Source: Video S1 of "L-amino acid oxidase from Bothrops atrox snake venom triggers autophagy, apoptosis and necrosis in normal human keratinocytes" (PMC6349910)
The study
The authors purify L-amino acid oxidase (LAAO), an enzyme that oxidises amino acids and releases hydrogen peroxide, from the venom of the snake Bothrops atrox. They test what it does to normal human keratinocytes, the main cell type of the epidermis, using viability assays, live imaging and markers of cell death.

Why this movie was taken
It is the untreated control for a companion movie of cells given LAAO at twice the EC50. Primary human keratinocytes from neonatal foreskin, grown in culture on mitomycin C-treated 3T3 fibroblasts, are filmed without toxin. Single panel, widefield phase contrast, 40X objective; no fluorescent marker, so grey levels show only optical contrast. The paper states one image every 5 min for 6 h; no clock is printed, and the file holds more distinct frames than that interval predicts, so time per frame is uncertain. Scale bar 50 µm.

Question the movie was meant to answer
How do the shape, cell-cell contacts, cytoplasm and nuclei of untreated keratinocytes look and behave over the filming period, as a baseline for comparison with treated cells?

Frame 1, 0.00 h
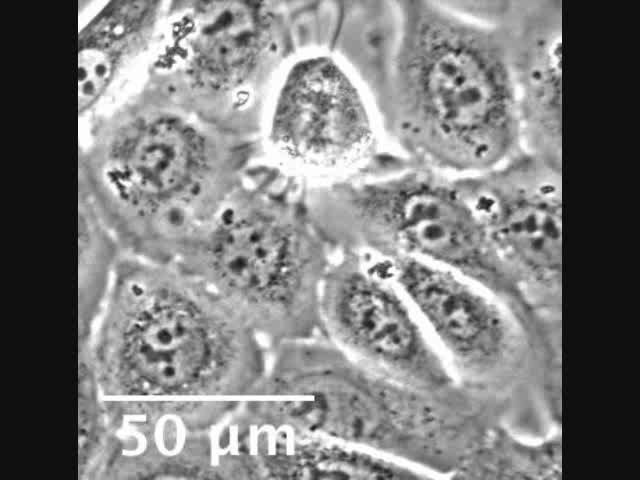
These human keratinocytes form a living, nearly confluent sheet, the culture counterpart of the proliferating basal epidermis. Each cell spreads on the dish through integrin-based adhesions and an actin-keratin cytoskeleton, and joins its neighbours through cadherin junctions and desmosomes. The companion experiment challenges this system with LAAO, whose hydrogen peroxide would be expected to damage membranes, mitochondria and DNA. Here no enzyme is present, so the cells show how much shape change, movement and division is normal.

At the start most cells look healthy: they lie flat, their thin margins meet those of neighbours, and mitochondria, vesicles and other granules crowd around the nucleus, leaving the outer cytoplasm clear. Intact oval nuclei hold several dense nucleoli, consistent with the active ribosome production of growing cells. Two slender cells lie side by side with matching nuclei, and are possibly recent daughters, though no division has been seen.

One cell has drawn up into a thick dome, hence its strong phase halo, while thin strands, probably retraction fibres, still tie it to its surroundings. It shows no clear nucleus or nucleoli, which fits entry into mitosis, but thickness could hide them, and detachment or early death would also round a cell. Later frames should discriminate.

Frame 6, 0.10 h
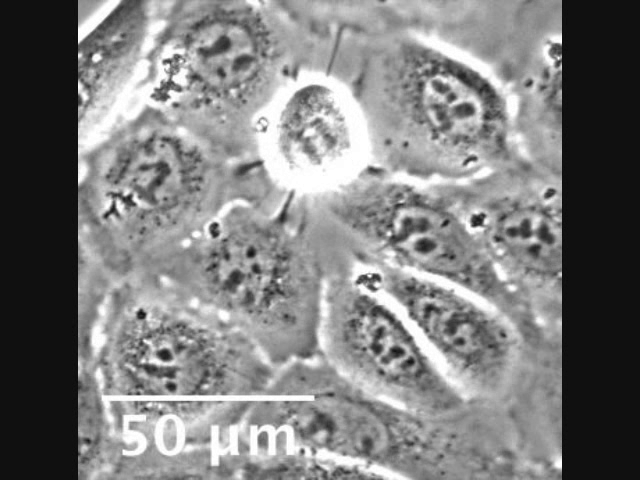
The rounded keratinocyte is in mitosis, which settles the question left open at the start. Over this interval its chromosomes first gathered into a single dense bar flanked by clearer zones, the expected look of a metaphase plate with spindle regions that exclude granules. The cell now holds two roughly parallel dense bars with a clear gap between them, so the sister chromatids have probably begun to separate in anaphase. No cleavage furrow is visible yet, and a tilted plate could still mimic two bars.

The cell has also rounded further onto a smaller footprint. In other cells, cortical actomyosin tension and osmotic pressure drive this rounding and give the spindle room. The remaining retraction fibres still anchor it, and in other cells they guide respreading.

Neighbouring cells keep intact nuclei and nucleoli while their margins shift; the one beside the dividing cell, toward the free upper edge, has thickened along its outer border, probably by local retraction.

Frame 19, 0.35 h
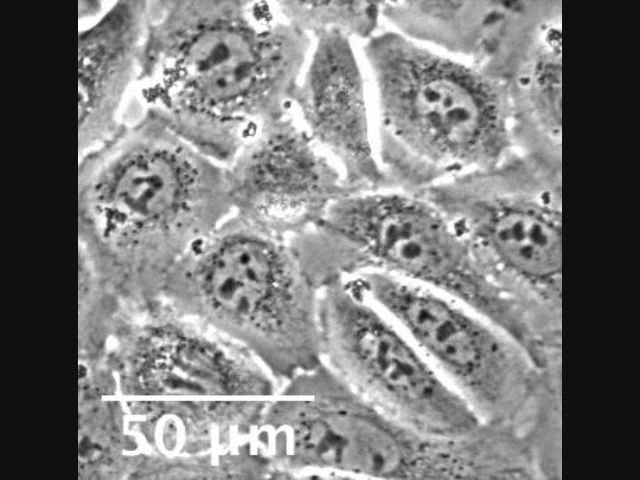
The mitotic keratinocyte has divided, confirming the anaphase reading. A furrow, in other cells pinched by an actomyosin ring, first split it into two rounded lobes, each with its own dense chromatin. The daughters then lost their phase halos and flattened, rebuilding adhesions and spreading over ground where retraction fibres had still been anchored. Most of this flattening falls between two consecutive images about 5 min apart, so the daughters regained their hold on the dish within minutes of cleavage.

One daughter is now a slender spindle, while the other is more compact with a thick, refractile end still unspread. Neither shows a clear nucleus or nucleoli, probably because chromatin is still decondensing and nucleoli re-forming. A midbody bridge may persist, as abscission cannot be judged. Their side-by-side layout across a bright cleft resembles the older slender pair, strengthening the guess that those are sisters.

Neighbours keep distinct nucleoli, except the cell at lower left, whose nucleus now looks streaked under crowded granules, perhaps from folding as the cell thickens.

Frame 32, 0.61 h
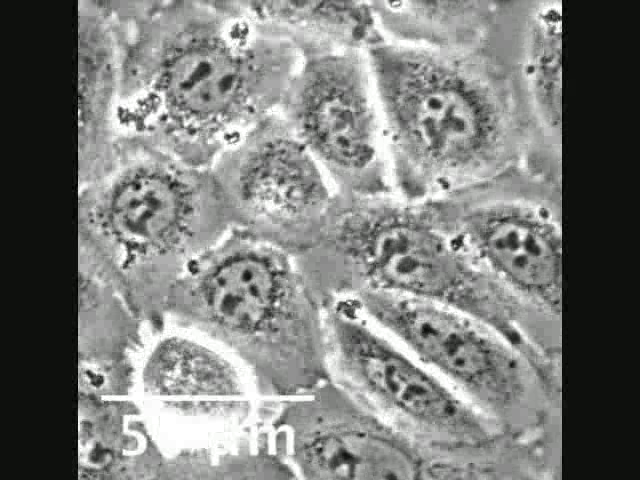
The keratinocyte at lower left is probably entering mitosis, which would make it the second division in this small field. Its borders thickened first. Its streaked nucleus then disappeared beneath granular cytoplasm, and the cell contracted into a haloed dome ringed by fine spikes, probably retraction fibres still attached where it had been spread. The streaking I put down to folding may instead have been an early sign of this change. No chromosome plate is visible yet, so detachment or injury remains possible.

Meanwhile the daughters of the first division are returning to interphase. The slender one has broadened, and a nuclear region with dark, irregular bodies has emerged, probably nucleoli re-forming as ribosomal gene transcription resumes. Its sister has flattened much of its refractile end and spread a clear margin, but its nucleus is still hard to resolve. The cleft between them has shortened as they spread, though phase contrast cannot show whether junctions have re-formed.

Most other neighbours keep intact nuclei and nucleoli, so rounding here is confined to single cells.

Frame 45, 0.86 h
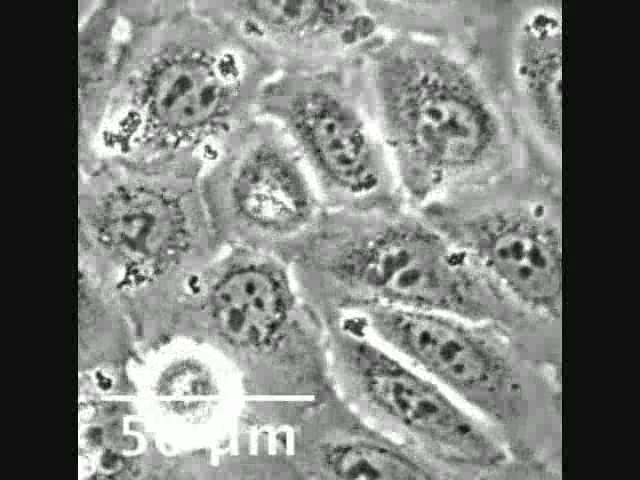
The second rounding keratinocyte keeps contracting, so mitotic entry remains the best reading but is still unproven. Its cell body has shrunk to roughly half its former width and its halo has intensified, as expected if cortical tension is pulling it into a taller sphere while its substrate adhesions are released. Its retraction fibres are now harder to see. A dark curved band surrounds a bright centre, but no straight metaphase plate has appeared. Chromosomes could be gathering there, or the thick cytoplasm may simply be bending light.

The first division's daughters are recovering unequally. The slender one now has a clearer oval nucleus with several compact dark nucleoli, supporting nuclear reassembly. Its sister has spread a broad, clear skirt of cytoplasm, yet refractile granules cluster over its centre and still hide the nucleus. The bright border between them has lengthened, correcting my impression that their cleft was steadily closing. By contrast, the slender daughter's gap to its other neighbour has narrowed, probably through margin spreading.

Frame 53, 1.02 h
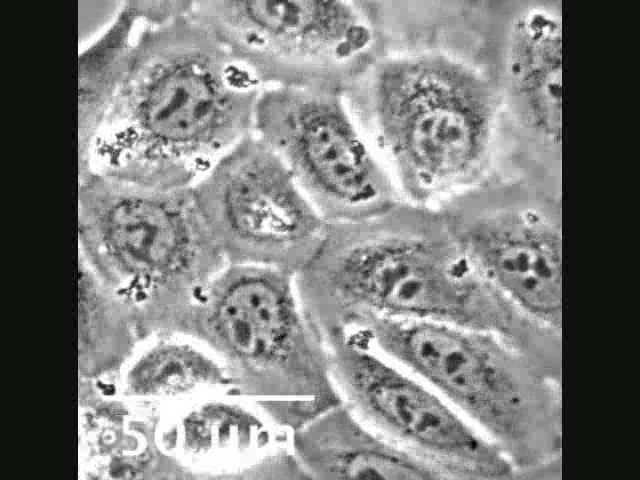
The second rounded keratinocyte has divided, so its rounding was mitotic and not injury or detachment. Cytokinesis first left two haloed lobes side by side, with a dense bar of probable segregated chromatin clear only in the upper one. A small bulge at that daughter's outer edge came and went, probably a cortical bleb that relieved pressure as the furrow closed. No metaphase plate was seen, so alignment and separation probably fell between recorded images.

Both daughters are now respreading into flattened ovals as adhesions rebuild. The upper one is further along, with a granular body around a dark central patch, while the lower keeps a brighter halo and is still thick. Neither shows a reassembled nucleus.

In the first pair, the refractile patch over the compact sister has shrunk, though its nucleus stays unclear, and their bright border has shortened again. The slender sister's gap to its other neighbour has reopened, so these margins fluctuate.

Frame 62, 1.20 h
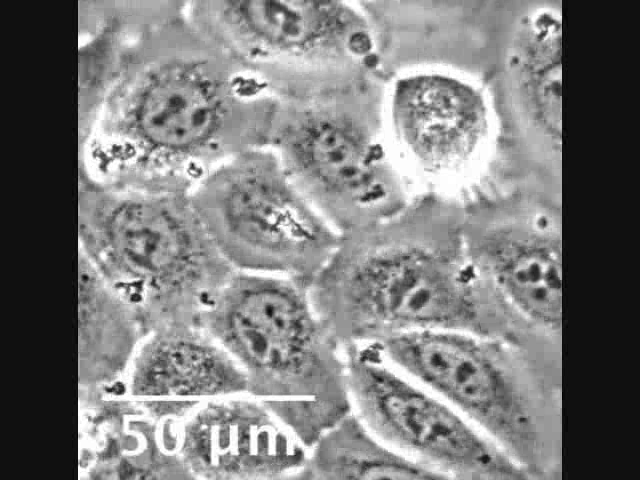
A third keratinocyte, across the gap from the slender first-division daughter, is probably entering mitosis. It began the interval spread, with several dark bodies, probably nucleoli, visible in its nucleus. Its margins then drew in, a halo formed around it, and its nuclear outline dissolved into granular cytoplasm. It is now a compact dome with fine spikes along its lower side, probably retraction fibres marking where it was attached. Nucleolar disassembly and nuclear envelope breakdown could explain the lost nucleus, but thickening could also hide it. With no metaphase plate visible, injury is not excluded, though two earlier roundings here ended in division.

As this cell withdrew, the bright gap beside the slender daughter largely disappeared, and that daughter's margin now lies flatter and broader, probably spreading into vacated ground.

The second division's daughters have flattened quickly: the lower one has lost most of its halo, and both show granular cytoplasm but no clear nucleus, so adhesion and spreading recover before nuclei become recognisable.

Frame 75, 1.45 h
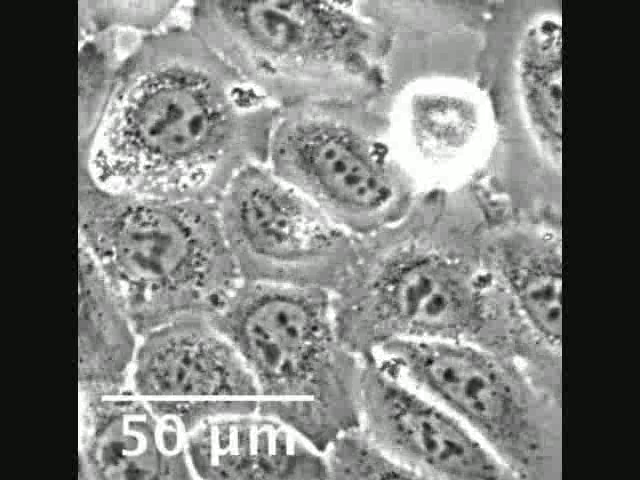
The third keratinocyte is moving further into mitosis, probably to metaphase. It has contracted onto a smaller, rounder footprint, its halo has intensified, and most of the fine spikes along its lower side are gone, as expected when adhesions are released and cortical tension raises the cell. Irregular dark clumps first appeared in its centre, then a short oblique bar flanked by brighter zones, probably chromosomes congressing to a plate. That bar has since given way to a diffuse ring, which could be a tilting plate or light bent by thick cytoplasm. No separated chromatin or furrow is visible, so division is unproven.

The slender first-division daughter now has a well-outlined oval nucleus with a row of compact nucleoli, consistent with return to interphase. Its sister's refractile patch has broken into scattered granules, but its nucleus remains indistinct, as do those of the second pair. Granules and borders sharpened across the sheet at once, indicating a focus change, so thinner bright borders do not establish tighter junctions.

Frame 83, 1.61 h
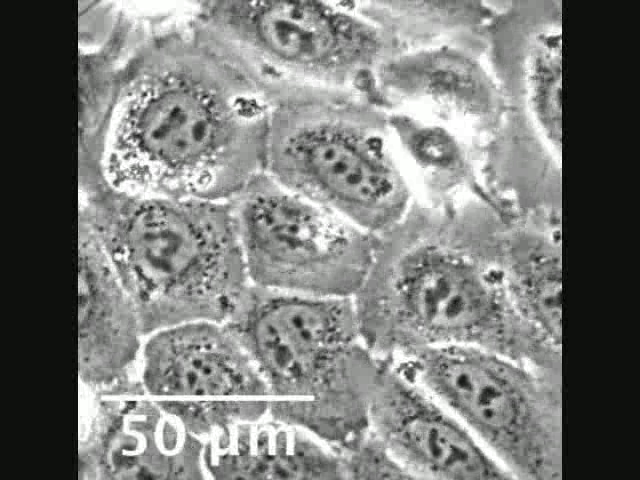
The third keratinocyte has divided, so all three cells seen rounding fully in this field were mitotic, and the ambiguous ring was not a sign of injury. Cytokinesis split its dome into two haloed lobes, and both daughters then began respreading, in a change that falls between two distinct images. As in the first division, recovery is unequal: the upper daughter is already a thin oval with a granular centre, while the lower remains a thick, tapered spindle, flanked by bright clefts and drawn out toward strands that probably mark old attachments. Neither has a recognisable nucleus.

Among the older daughters, the upper cell of the second pair now shows several compact dark bodies, probably re-forming nucleoli, so nuclear recovery again follows spreading. The first pair's compact sister has become a broad polygon with sharper borders against its neighbours, fitting reintegration into the sheet, though its nucleus stays partly masked by granules.

A spiky halo at the upper-left edge may be another cell rounding, but too little is in view to tell.

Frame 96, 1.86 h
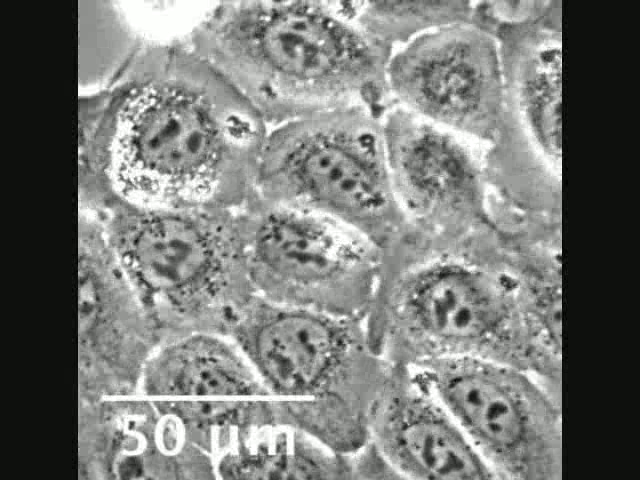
The third division's daughters are completing their return to the sheet, and the lagging lower one has caught up. It changed abruptly from a thick, tapered spindle into a broad, flat cell as its strong halo vanished, so adhesion and spreading probably outpaced the image sampling. Its advancing margin reduced the wide cleft beside the slender first-division daughter to a narrow bright seam, although phase contrast cannot show whether junctions have formed. Both new daughters have granules massed over their centres and no resolvable nucleus or nucleoli, so spreading again precedes visible nuclear recovery.

The keratinocyte at the upper-left edge is probably a fourth cell rounding for mitosis: its spiky halo has become a smooth, intense dome, and smooth, granule-free ground now lies beside it. Chromosomes cannot be seen, so detachment remains possible.

Its neighbour keeps an intact nucleus and nucleoli despite a dense crescent of refractile vesicles, which argues against overt death. The first pair's compact sister now shows elongated dark bodies, probably nucleoli, beside its remaining bright granules.

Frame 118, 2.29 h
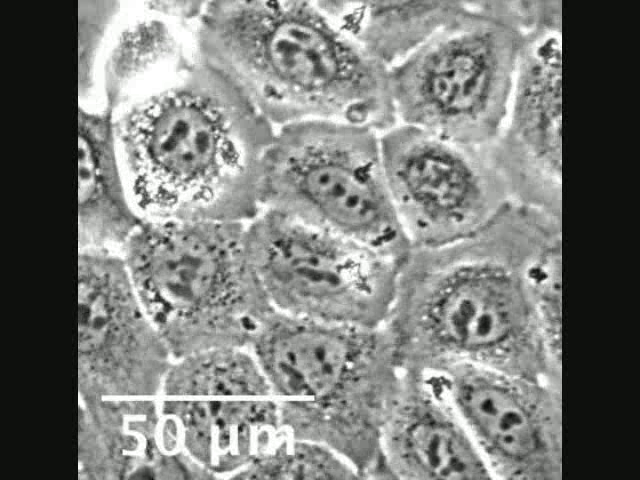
The third division's daughters are now rebuilding interphase nuclei, which supports the sequence of spreading first and visible nuclear recovery later. Both have gained an oval nuclear outline containing irregular, elongated dark bodies, probably nucleoli re-forming as ribosomal transcription resumes. The lower daughter has also spread into a polygon, and the wide bright cleft along its outer side has largely closed.

The rounded keratinocyte at the upper-left edge stayed a bright dome for most of the interval, then quickly became a flatter, granular oval that still keeps a strong halo. Respreading after mitosis fits this change, but no plate, furrow or identifiable sister was seen, so a fourth division remains unproven.

Its vesicle-rich neighbour keeps an intact nucleus and nucleoli, again arguing against overt death. Its left margin has drawn close to the vesicles and thickened, while a neighbour's nucleus has come into view beside it; the whole field drifts slowly, so this need not be active migration. A dark clump has shifted toward its nucleus, possibly internalised cargo carried along microtubules, although a surface particle could move similarly.

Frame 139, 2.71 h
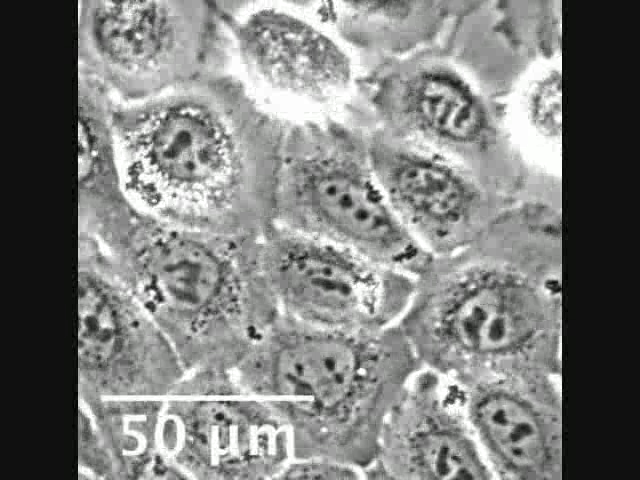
The keratinocyte at the upper edge, beside the vesicle-rich cell, is probably entering mitosis. Its large nucleoli first broke up and faded while it was still spread; then its margins retracted and it rose into a haloed dome with spikes, probably retraction fibres. Because nuclear change preceded rounding, thickness alone cannot explain the lost nucleoli, and prophase disassembly fits better. A cell at the right edge rounded earlier in the interval and stays domed; it too may be mitotic, but neither cell shows a plate or furrow.

The upper-left cell has lost its halo and spread into a flat, granular cell with irregular central dark bodies. This recovery weakens the case for detachment or death, though a fourth division remains unproven without a visible sister.

The third division's upper daughter holds sharper elongated dark bodies, probably re-forming nucleoli, while its cell body has narrowed between the two rounding neighbours, perhaps as shared contacts are pulled. The vesicle-rich cell keeps its nucleus and nucleoli.

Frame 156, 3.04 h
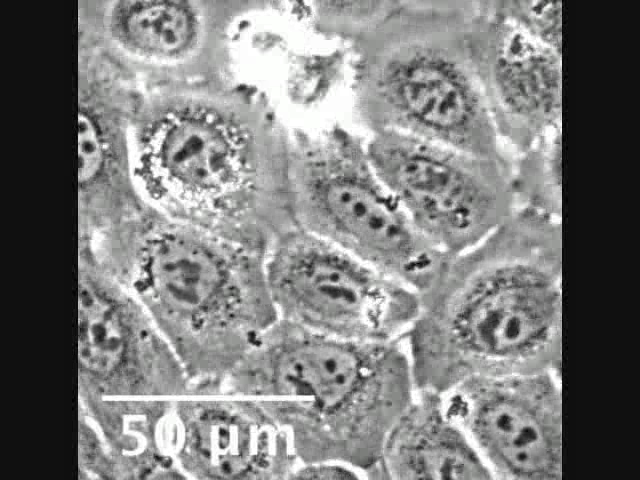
The keratinocyte at the upper edge is dividing, which confirms that its early loss of nucleoli was prophase and makes this the fourth clear division in the field. It first shed its elongated footprint and rounded into a smaller, strongly haloed dome, then briefly showed an oblique dark band with brighter flanks, probably chromosomes at or leaving the metaphase plate. A constriction now separates two irregular, haloed lobes, each with darker material inside, about 20 min after the dome first formed. The ragged outline probably reflects cortical blebbing and retraction fibres.

The domed cell at the right edge rapidly lost its halo and became a flat, granular cell. That resembles post-mitotic respreading, but its division was not seen. The upper-left cell now has an oval nucleus with distinct nucleoli, strengthening the case that it had divided.

The third division's upper daughter has broadened again, so its earlier narrowing was temporary. In the vesicle-rich cell, the vesicles still encircle an intact nucleus and remain densest on the same side, so their arrangement has not clearly changed.

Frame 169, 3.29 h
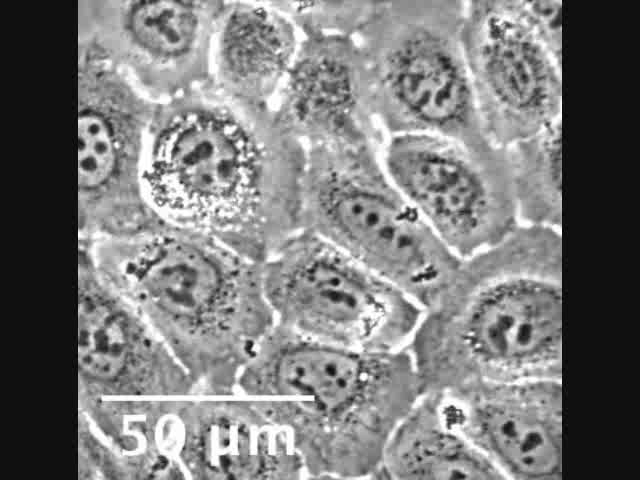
The fourth division has finished at the level of cell shape, and both daughters are rejoining the sheet. Once the lobes drew apart, most of their halo vanished in one abrupt step, as expected when cortical tension falls and adhesions spread again. Recovery is unequal, as before: the daughter nearer the third division's cells flattened first and now blends into the sheet, while its sister remains a compact oval rimmed by bright clefts. Both have granules over their centres and no resolvable nucleus, so spreading again leads nuclear recovery. Abscission cannot be judged.

The cell at the right edge now shows an elongated nuclear region with dark bodies, probably re-forming nucleoli, which strengthens the case that it too had divided.

The vesicle-rich cell keeps the same nucleus and nucleoli, and its vesicles still surround the nucleus at much the same distance, typically about 11 µm from its centre, so no net inward or outward transport is evident. Borders sharpened across the sheet, probably partly through focus, so they do not establish retraction or stronger junctions.

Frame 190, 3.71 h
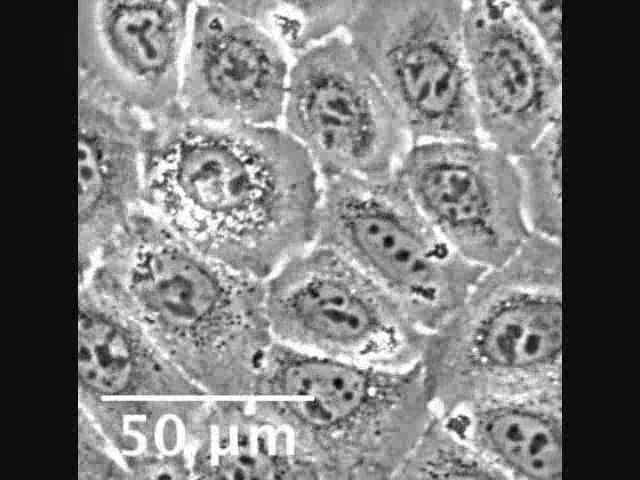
The fourth division's daughters are now rebuilding interphase nuclei, again after they had spread. The sister that lagged has grown from a compact oval into a broad polygon, and both cells have gained an oval nuclear outline with irregular dark bodies, probably re-forming nucleoli. A bright seam separates them, crossed from about the middle of the interval by a short dark strand. It spans the gap between the two sisters and stays in place from image to image, so it is probably the midbody bridge, though a contact between their margins could look the same.

The vesicle-rich cell is flattening. Its thick outer edge thinned, mostly late in the interval, while a broad, clear lamella on the opposite side meets its neighbours. Its vesicles keep their spacing around the nucleus as this happens. The nucleus remains intact, but its nucleoli look paler, perhaps because vesicles overlie them or focus changed.

The third division's lower daughter has a clearer nucleus and less cleft around it. No new cell rounded, and the sheet stays nearly continuous.

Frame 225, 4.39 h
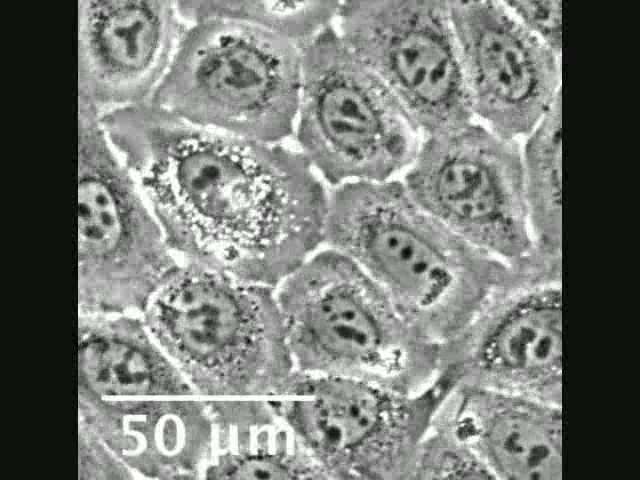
The sheet is in a quiet phase between divisions, with cells renegotiating space and growing a flatter mosaic. The vesicle-rich keratinocyte has pushed a clear, pointed lamella away from its vesicle cluster, probably by actin-driven protrusion, and its vesicles have scattered toward its opposite side. A dense nucleolus reappeared early and stayed sharp, so its earlier paleness was probably overlap or focus, not nucleolar loss. The cell below it, which has stayed spread and undivided since the start, drew in its outer margin as a neighbour advanced, while its clustered granules dispersed around an intact nucleus. Without a halo, this looks like local retraction, not mitotic rounding.

The fourth division's daughters now have sharper nuclei and nucleoli. The dark strand across their seam persisted for most of the interval, then shortened to a compact dark dot at the seam. That sequence fits a midbody bridge thinning toward abscission and leaving its dense core, about 80 min after cleavage, though phase contrast cannot show the cut itself.

In the slender first-division daughter, two dark clumps merged into one curved body beside the nucleus, perhaps internalised material gathered by microtubule transport.

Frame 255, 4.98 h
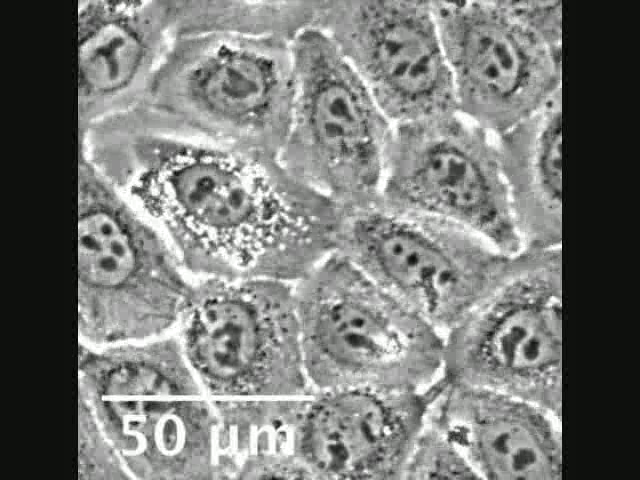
The sheet stays in its quiet phase, as neighbours trade territory without dividing. The keratinocyte at the left edge has advanced steadily: its nucleus, with several compact nucleoli, has come fully into view, and its lamella has pushed against the undivided cell below the vesicle-rich one. Fine streaks fan toward that contact, possibly actin bundles or membrane folds under tension. The contacted cell has shifted away and its round nucleus has narrowed to an oval, perhaps squeezed by the cytoskeleton as the cell gets narrower.

A similar exchange occurs beyond the vesicle-rich cell, where the fourth-division daughter that spread first has lost its rounded flank and become a tapered wedge, mostly late in the interval, while the third division's lower daughter has filled the space. The dark dot left by the strand between the fourth division's sisters now lies just beside the seam, on the other sister's side. This fits a midbody remnant kept by one daughter, as in other cells (PMC7994562).

In the vesicle-rich cell, vesicles have cleared from over part of the nucleus and exposed further nucleoli, supporting overlap as the cause of their earlier paleness. The slender first-division daughter's curved dark body has straightened and now overlaps its nucleus, fitting internalised cargo, although a surface particle remains possible.

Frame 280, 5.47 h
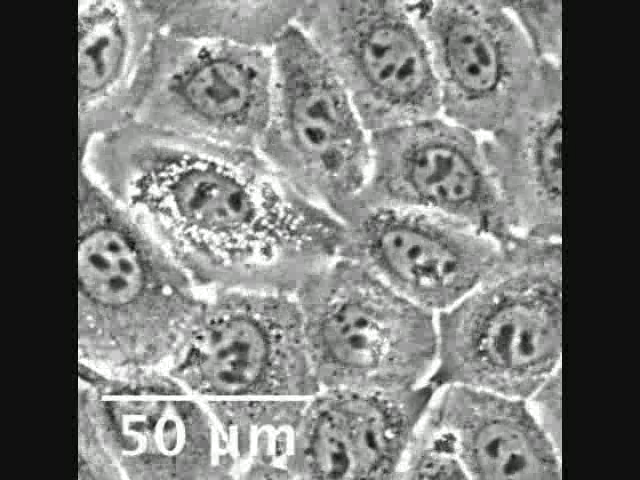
The sheet stays in interphase, and the contest at the left margin resolves into a tighter contact. A thick, bright gap opened early between the advancing left-edge keratinocyte and the undivided cell below the vesicle-rich one, as the fine streaks there faded, perhaps when tension or local adhesion was released. The gap then shrank to a slit as the left cell's lamella filled the space, while the contacted cell's corner drew into a granule-packed point, probably a remnant still tethered by adhesions. Its nucleus has become broader again, so the earlier narrowing was a reversible deformation.

Beyond the vesicle-rich cell, the third division's lower daughter has drawn in its long tip and become a compact polygon; bright clefts around it have faded. The tapered fourth-division daughter beside it keeps its wedge shape, and the dark dot, probably a midbody remnant, is back within the bright seam between the fourth division's sisters. The slender first-division daughter is also shorter, and its dark body has gathered into a clump over the nucleus.

In the vesicle-rich cell, vesicles now extend into one tapering end, but its nucleus and nucleoli persist. No cell rounds up, so this remodelling requires neither division nor visible death.

